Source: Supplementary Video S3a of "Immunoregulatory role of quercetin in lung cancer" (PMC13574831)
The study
The authors expose human lung cancer cell lines (A549, adenocarcinoma; H520, squamous cell carcinoma) to quercetin, and also use mouse lung tumour models and cultured lung slices, to test how it affects tumour cells and immune responses.

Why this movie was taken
It is one of three control recordings of H520 cells in a scratch (wound healing) assay, for comparison with wells given 50 µM quercetin. Cells were grown in a 24-well plate for 24 h, treated with mitomycin C (a blocker of cell division) for one hour, scratched with a 100 µl pipette tip, washed and put straight on the microscope. This well received no quercetin; the paper describes its control generally as the matching amount of the solvent DMSO. Single panel, phase contrast, greyscale, no fluorescent marker. The band without cells in the first frame is the scratch. One image every 20 min for about 20 h; no clock or scale bar is visible in the frames.

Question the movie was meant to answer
How do H520 cells on either side of a scratch behave over time without quercetin, and what happens to the cell-free area?

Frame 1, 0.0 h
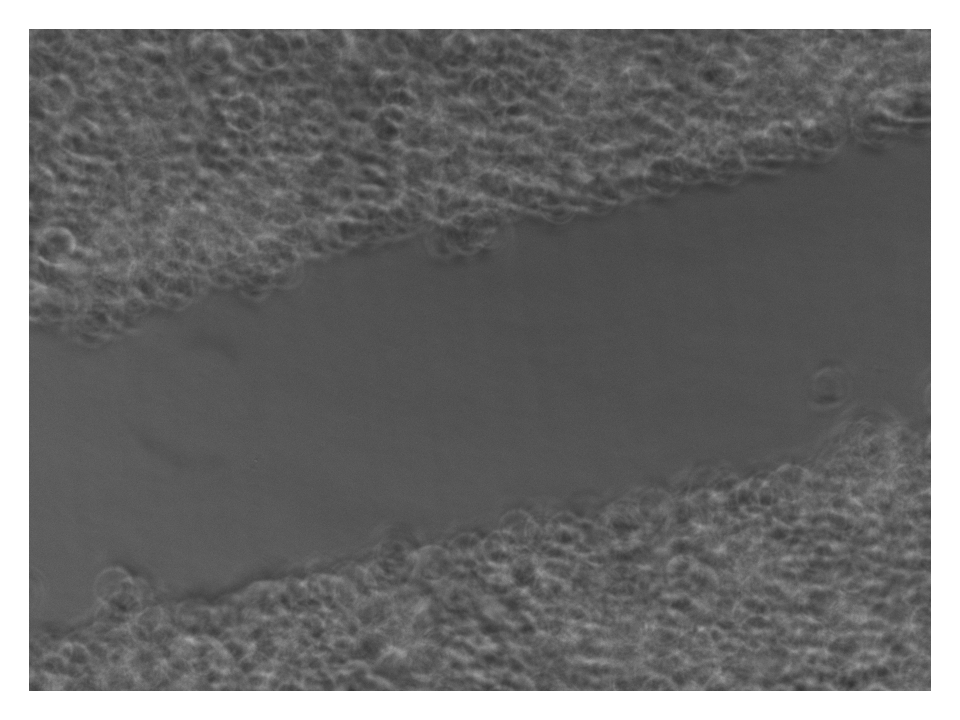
Two sheets of H520 squamous carcinoma cells face each other across a strip from which the pipette tip has just torn their neighbours. In other epithelial cultures free space alone is enough to set edge cells spreading and moving, whereas signals from damaged cells have a less certain role (PMC3167843). Edge cells there typically activate Rac, push out actin-rich lamellipodia and form new integrin adhesions. Cadherin junctions can then let these leaders and the rows behind advance as a sheet, while myosin contraction brings up the cell rears. Mitomycin C crosslinks DNA; an hour of it cut division in kidney epithelial sheets to less than a fifth within 3 h (PMC5990758), so any closure here should mainly report migration and spreading, including relaxation of crowded cells into free space. Without quercetin, this well sets the baseline for that capacity.

At this moment the cells have not visibly begun to respond. Both sheets are densely packed, with many rounded, overlapping outlines, and their margins still follow the tip's path with no broad, flat protrusions reaching onto the bare floor. Small clumps bulge from both edges, probably cells pushed up or partly detached by the scrape rather than early leaders. One round, isolated cell lies in the gap near the lower sheet, probably dislodged; whether it is alive or attached cannot be told yet. Low phase contrast could hide very thin lamellipodia.

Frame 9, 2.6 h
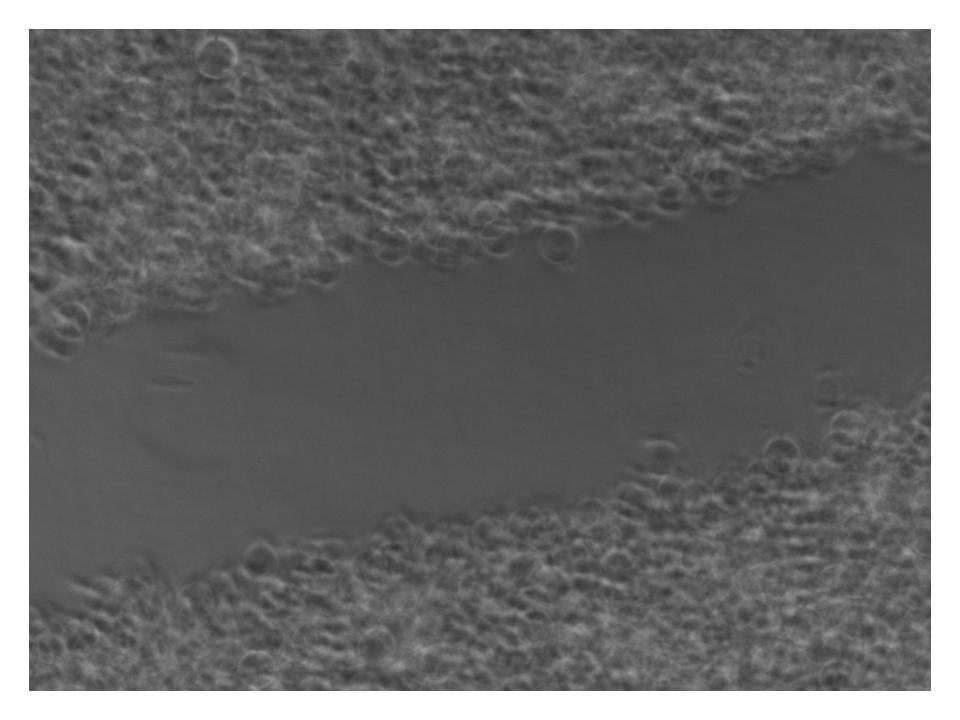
The two H520 sheets have started to move into the wound, slowly and about equally. Each margin has gained less than half a cell diameter on average, so the gap is only about a ninth narrower. The movement is concentrated at the front: cells four or five rows back have barely shifted, so the front rows are loosening and spreading outward rather than the whole sheet sliding. Most edge cells still look round and stand out as separate bulges, with no broad lamellipodia resolved. This early advance could come from crowded cells relaxing outward, from thin protrusions pulling beneath the rounded bodies, or from both.

The margins have become scalloped. On the lower front a low, elongated cell now juts ahead of its neighbours, a first hint of flattening. On the upper edge a round cell has popped partly out of the front, while the clump seen at the start no longer stands out because neighbours have drawn level, which fits scraped-up cells better than leaders. The isolated cell has stayed put without spreading, so it does not contribute to closure. A large round cell stands out within the upper sheet. With mitomycin C it is more likely loosely attached or overlying than mitotic, and no division is visible.

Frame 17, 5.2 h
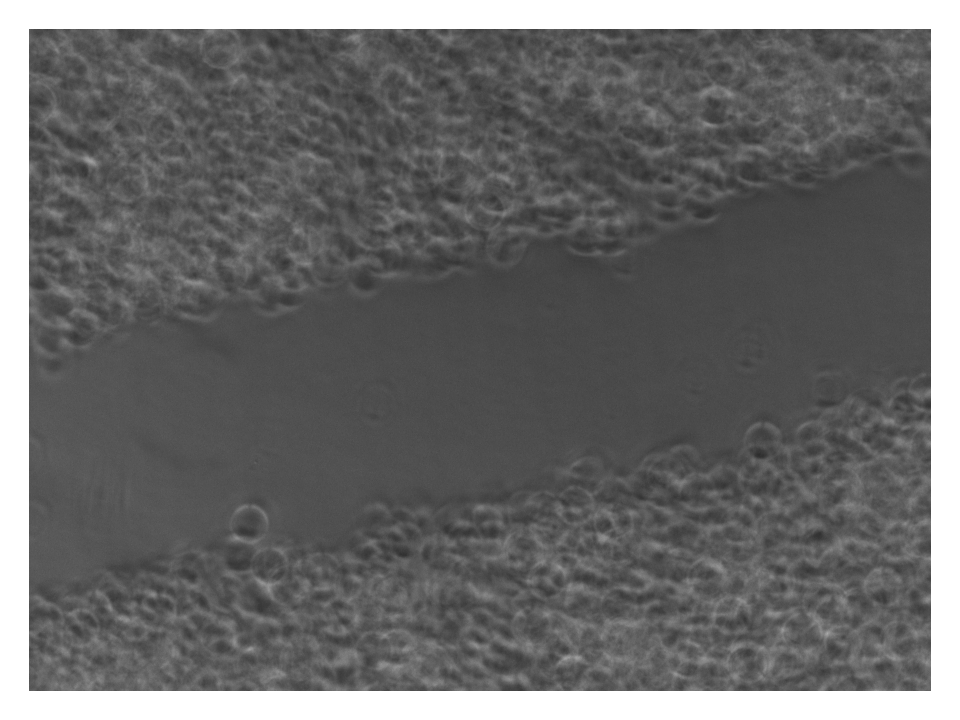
The H520 sheets keep closing the wound slowly and now advance as cohesive fronts. Each margin has moved roughly a third of a cell diameter, narrowing the gap by about a tenth. The group that jutted from the lower sheet has been absorbed as neighbours drew level. A round cell on the upper edge stood clear of the front by 3.3 h, shifted about a diameter along it, and had merged into it by 4.6 h. That weakens the idea that such bulges lead. A front without lasting fingers fits cells held together by junctions, with crowded rows behind and perhaps a shared actin cable along the edge. Beside that round cell the upper edge formed a straight, low stretch at about 3.3–3.9 h. This is an early sign that some edge cells flatten along the wound, whether by spreading or under edge tension. Neither cable nor junctions can be seen here.

Some cells remain round. One on the lower margin has been carried along with it, while another has been displaced about a cell diameter outward yet still touches the sheet. Neither has flattened, so they were probably pushed or towed, although weak crawling is possible. Broad lamellipodia remain unresolved, and no division is evident, so movement and spreading remain the likeliest source of closure.

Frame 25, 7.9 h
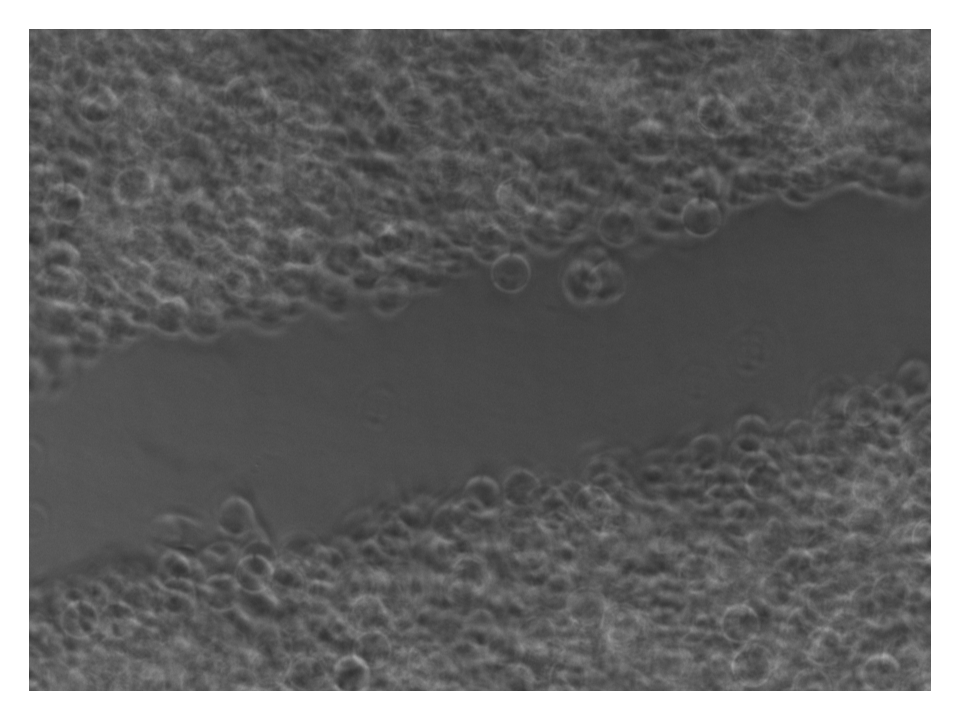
The H520 sheets keep creeping into the wound at roughly their earlier pace, each margin gaining about a third of a cell diameter and narrowing the gap by around an eighth. At one end of the visible upper front the scalloped row of bulges gives way by about 6–6.6 h to a smooth, low, continuous edge that then persists. Edge cells there have probably flattened onto the floor, although tension along the margin could also straighten it. Elsewhere both fronts stay broad and rounded, which fits short-range spreading better than strong leader-driven migration.

The upper edge is looser near its middle. Where the earlier round cell had merged, a round cell re-emerges by 5.9 h with a thin, spread lobe beside it; the lobe rounds up by 7.2 h, leaving a group of similar-sized round bodies ahead of the margin, with another round cell protruding nearby. Weak substrate adhesion probably makes these cells spread only briefly and then let go. The lobes could also be blebs of a dying cell, but no fragmentation is visible.

On the lower edge, neighbours draw up around the displaced round cell, which becomes less spherical. A thin, straight profile lies beside it, possibly a first attachment or protrusion, and a low, flattened cell lies next to it. The lower front also reaches the isolated cell of the first frame, which never moved or spread. Rounding alone does not show mitosis, and no division is evident.

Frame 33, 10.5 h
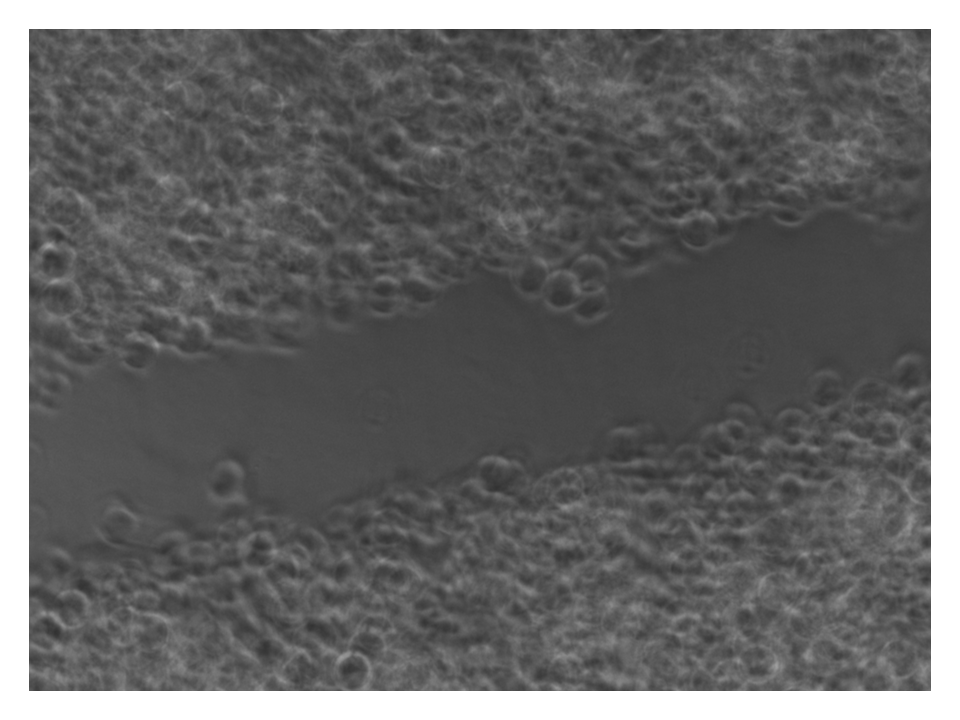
The H520 sheets keep closing at a similar pace, each margin gaining roughly 0.4 cell diameter and narrowing the gap by about a sixth. Along a further part of the upper front, edge cells become low and elongated parallel to the wound from about 9 to 9.5 h, while the smooth, flattened stretch near the end of that front persists. Flattening is thus spreading along the edge. It probably comes from thin lamellipodia, although tension along the edge could also stretch the cells.

The lobed clump on that edge separates into several intact round cells by about 9 h and stays linked to its round neighbour and the sheet, weakening the dying-cell idea raised at 7.9 h. The cells are each about as large as other round cells nearby, so they were probably overlapping rather than newly divided.

At the lower edge, the displaced cell moves about another diameter outward by 9 h, then nearly stalls. From about 8.5 to 9.8 h a second, smaller outline links it to the sheet, either a follower or the cell's own trailing part. A second cell beside it creeps obliquely outward with a thin process at its base, suggesting attachment and weak crawling. Neither draws out a lasting finger, so closure still looks collective rather than leader-driven.

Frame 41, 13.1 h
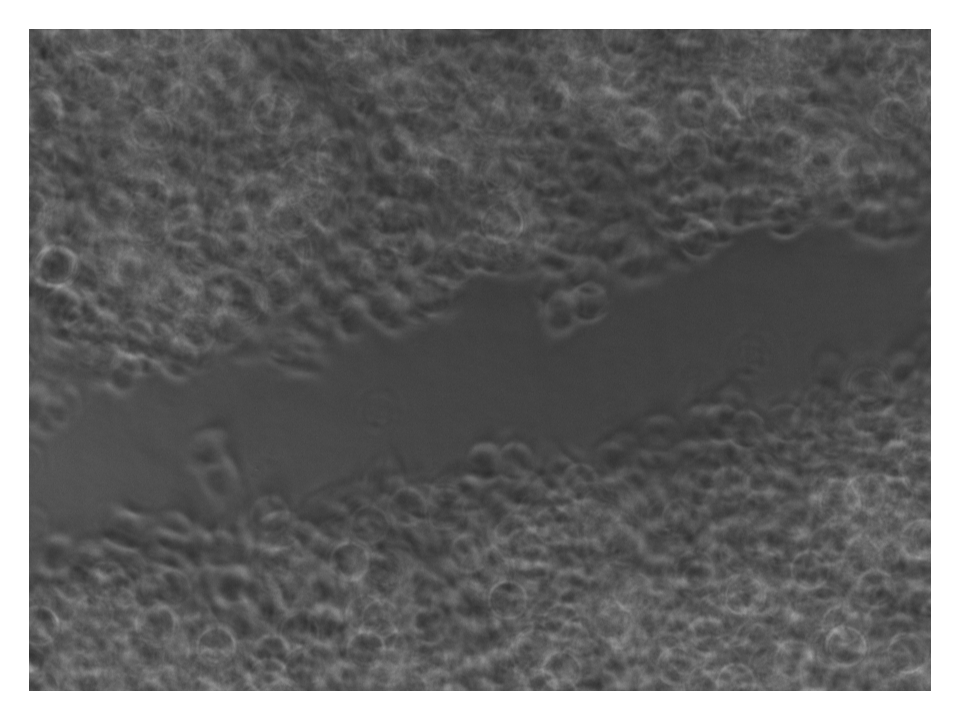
Crawling and spreading become more visible without speeding closure. Each H520 margin gains about a third of a cell diameter or less and the gap narrows by roughly a seventh. On the upper front, the elongated cells that lay along the edge swing obliquely toward the gap by about 11.5–11.8 h and move forward, then turn partly back by 13.1 h. A swing out of line with the edge fits active protrusion better than stretching by edge tension alone. Lamellipodia themselves remain unresolved.

On the lower edge, the obliquely creeping cell flattens by about 11.8 h and joins a row of low, elongated neighbours. The displaced cell lengthens outward, its far end widening like a cell that is gripping and spreading, and by 11.8 h the outline behind it is distinct again. This is probably a follower, though one folded or stretched cell is possible. By about 12.5–13.1 h thin, straight processes also begin to project from two other places on the lower front, perhaps early protrusions.

The round group on the upper edge compacts and barely advances as the sheet approaches, so it does not lead. No division can be established.

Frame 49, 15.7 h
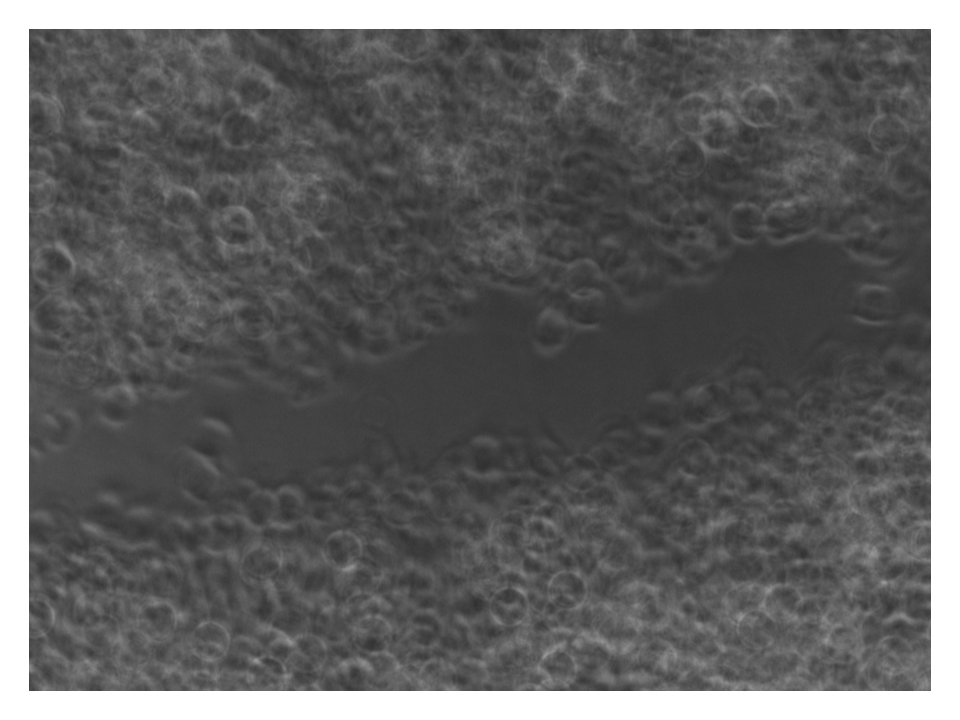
Closure continues by flattening and short-range crawling, perhaps slightly faster. Each H520 margin gains roughly half a cell diameter and the gap narrows by about a quarter, a fraction inflated by the smaller space left. Along the upper front, the low, elongated edge cells broaden into a smoother margin. The rows behind follow but lag: cells one to two rows back move about half to two-thirds as far as those near the edge, and cells four or five rows back a fifth as far or less. The sheets are therefore stretching out from the front, which fits edge cells spreading and pulling or making room for crowded neighbours. The thin processes on the lower edge lengthen onto bare floor. They are probably exploratory protrusions and so support active crawling, though whether they are filopodia or lamellipodial edges, or partly optical shadows of steep cell sides, is unresolved.

The displaced group separates into two bodies by about 15.4 h, supporting a leader and follower over one folded cell. Its tip is now within roughly a cell diameter of the upper sheet, partly because both sheets have approached it. The round group on the upper edge loosens, one cell shifting about half a diameter outward. Another round cell enters along the wound from outside the field by 14.1 h and almost bridges it; it may be drifting or pushed. No division can be established.

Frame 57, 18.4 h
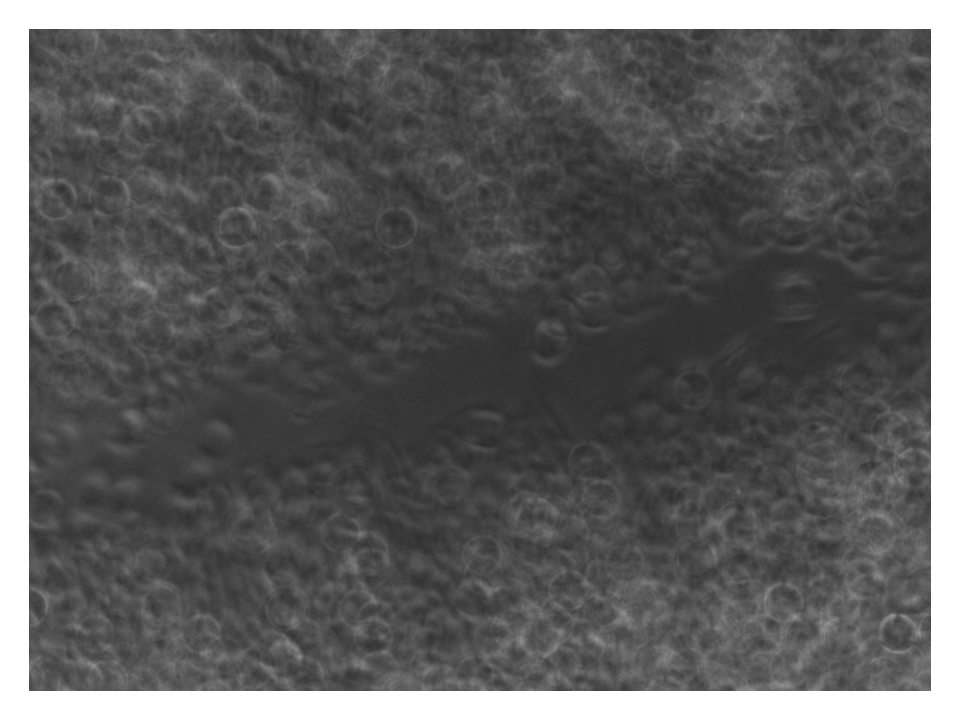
The H520 sheets keep migrating collectively and, near both ends of the visible wound, have almost met. The open space shrinks by somewhat more than a third, each margin gaining roughly half a cell diameter. That is about the same pace as before, so nothing here shows the fronts slowing as they approach each other. At least one thin process from the lower edge reaches farther onto bare floor, supporting active crawling, with the rows behind following.

The displaced leader barely moves, rounds up again and no longer stands clearly apart from the advancing fronts, so it marks the gap rather than driving closure. The upper round group is mostly absorbed, leaving one oval cell in front. The other round cell travels steadily along the open channel by about two diameters, away from the narrowing end. It stays unspread, so pushing or drift remains likelier than crawling.

More round cells stand out on both sheets, some appearing or vanishing within 20–40 minutes, which suggests loose overlying cells. No division can be established.

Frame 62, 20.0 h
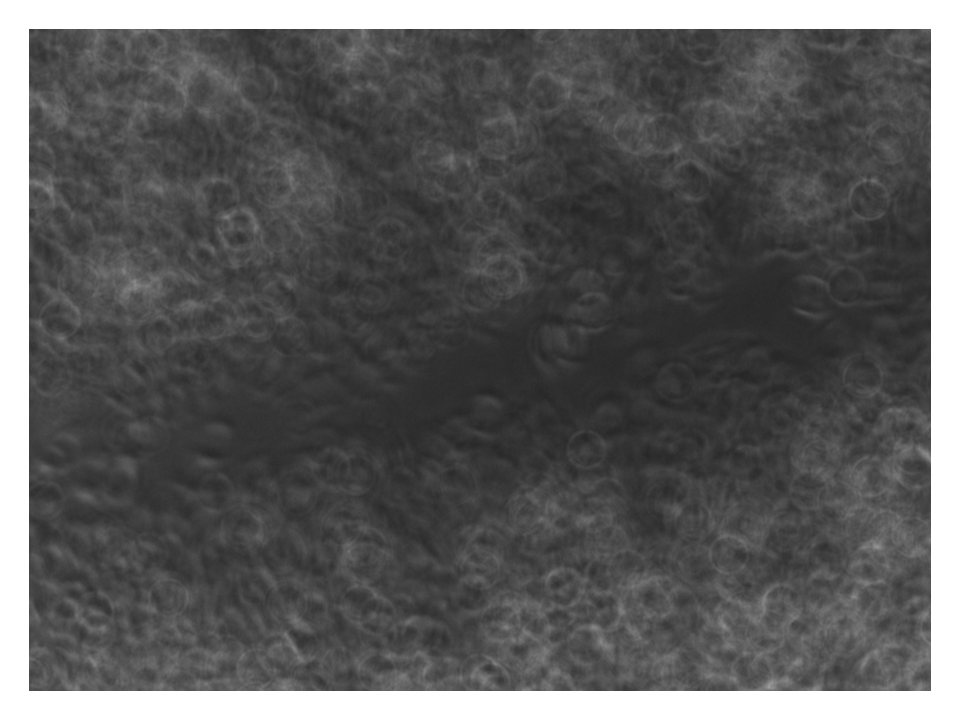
The H520 sheets keep closing the wound and end the recording with most of the original gap covered but a narrow open channel still running through the middle. Over this interval they take roughly another quarter of the remaining space, unevenly. Low, elongated cells spread into the channel from both margins, and round cells on the lower edge are carried inward with the sheet, so spreading and crawling probably still work alongside pushing from behind. Where the fronts nearly touch, whether new junctions have sealed them cannot be resolved.

The oval cell ahead of the upper front stays in place while its outline becomes doubled from about 19.3 h. A neighbouring round cell probably overlaps it; defocus could add to this, and division is not established. The travelling round cell stalls, then shifts about half a diameter into the closing end, which fits passive displacement. Without quercetin, these cells can therefore nearly close a scratch in 20 h with division largely blocked.

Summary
Two crowded H520 sheets close a scratch mainly by collective movement and spreading, because mitomycin C should largely block division and none could be established. At 0 h the margins still follow the tip's path. By 2.6–5.2 h both sheets have advanced as broad, scalloped fronts of mostly round cells, leaving about four-fifths of the gap. Short flattened stretches already appear on the upper edge at 3.3–3.9 h, and a smooth, low edge persists at one end of it from about 6 h. Between 55 and 60% of the gap remains at 10.5 h, when more upper edge cells have become low and elongated. Around 11.5 h these cells swing toward the gap, and from about 12.5 h thin processes project from the lower edge, so crawling becomes more visible. A third to two-fifths of the gap remains at 15.7 h and roughly a sixth at 20.0 h. Each margin gains about three cell diameters in all, at a fairly steady pace. Cells near the front travel farthest, while those four or five rows farther back move a quarter as far or less, so the sheets stretch out from their edges rather than slide as blocks. Clumps at the edges are mostly overtaken or absorbed and never draw out lasting fingers. Lamellipodia, adhesions and junctions are not resolved, so their roles are inferred from other epithelia.

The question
Without quercetin, both H520 sheets advance toward each other and cover most of the cell-free area, but a narrow, uneven channel remains at 20.0 h. The movie answers this clearly for the overall behaviour: the 0.0, 5.2, 10.5, 15.7 and 20.0 h frames show progressive narrowing from both sides, and edge cells flatten and extend along the way. The two sister control wells, recorded with the cells appearing smaller, also close most or nearly all of their gap in 20 h. This movie answers only partly how closure works, because pushing from behind and crawling cannot be separated and the final contacts are blurred. It also cannot by itself show any effect of quercetin, being one field of one control well without a scale bar.

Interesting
The advance is steepest at the edge and fades within four or five rows. Crowded cells relaxing outward and edge cells pulling could both do this. In kidney epithelial sheets treated with mitomycin C, speed rises as cells become larger and falls when lamellipodia are blocked, so spreading there is not passive relaxation (PMC5990758). I am fairly sure of the gradient but not of its cause. Varying seeding density, inhibiting Rac or Arp2/3, and measuring traction forces would test it.

The displaced lower cell and its probable follower lead the front for hours, then stall and round up as the sheets catch up. An upper edge cell likewise merges with the front, re-emerges round and sits in a clump that barely advances. Being in front may not make an H520 cell a leader; weak adhesion could explain this. Confidence is moderate for the behaviour and low for the cause. Sparse membrane labelling with paxillin and E-cadherin imaging would help.

Round outlines become more conspicuous and the sheets patchier by 15.7–20.0 h. This could reflect overlying, extruded or dying cells, and thinning as cells spread, but gradual dimming of the image or focus drift could exaggerate it. Confidence is low. Z-stacks with nuclear, annexin V and phospho-histone H3 labels would distinguish these.

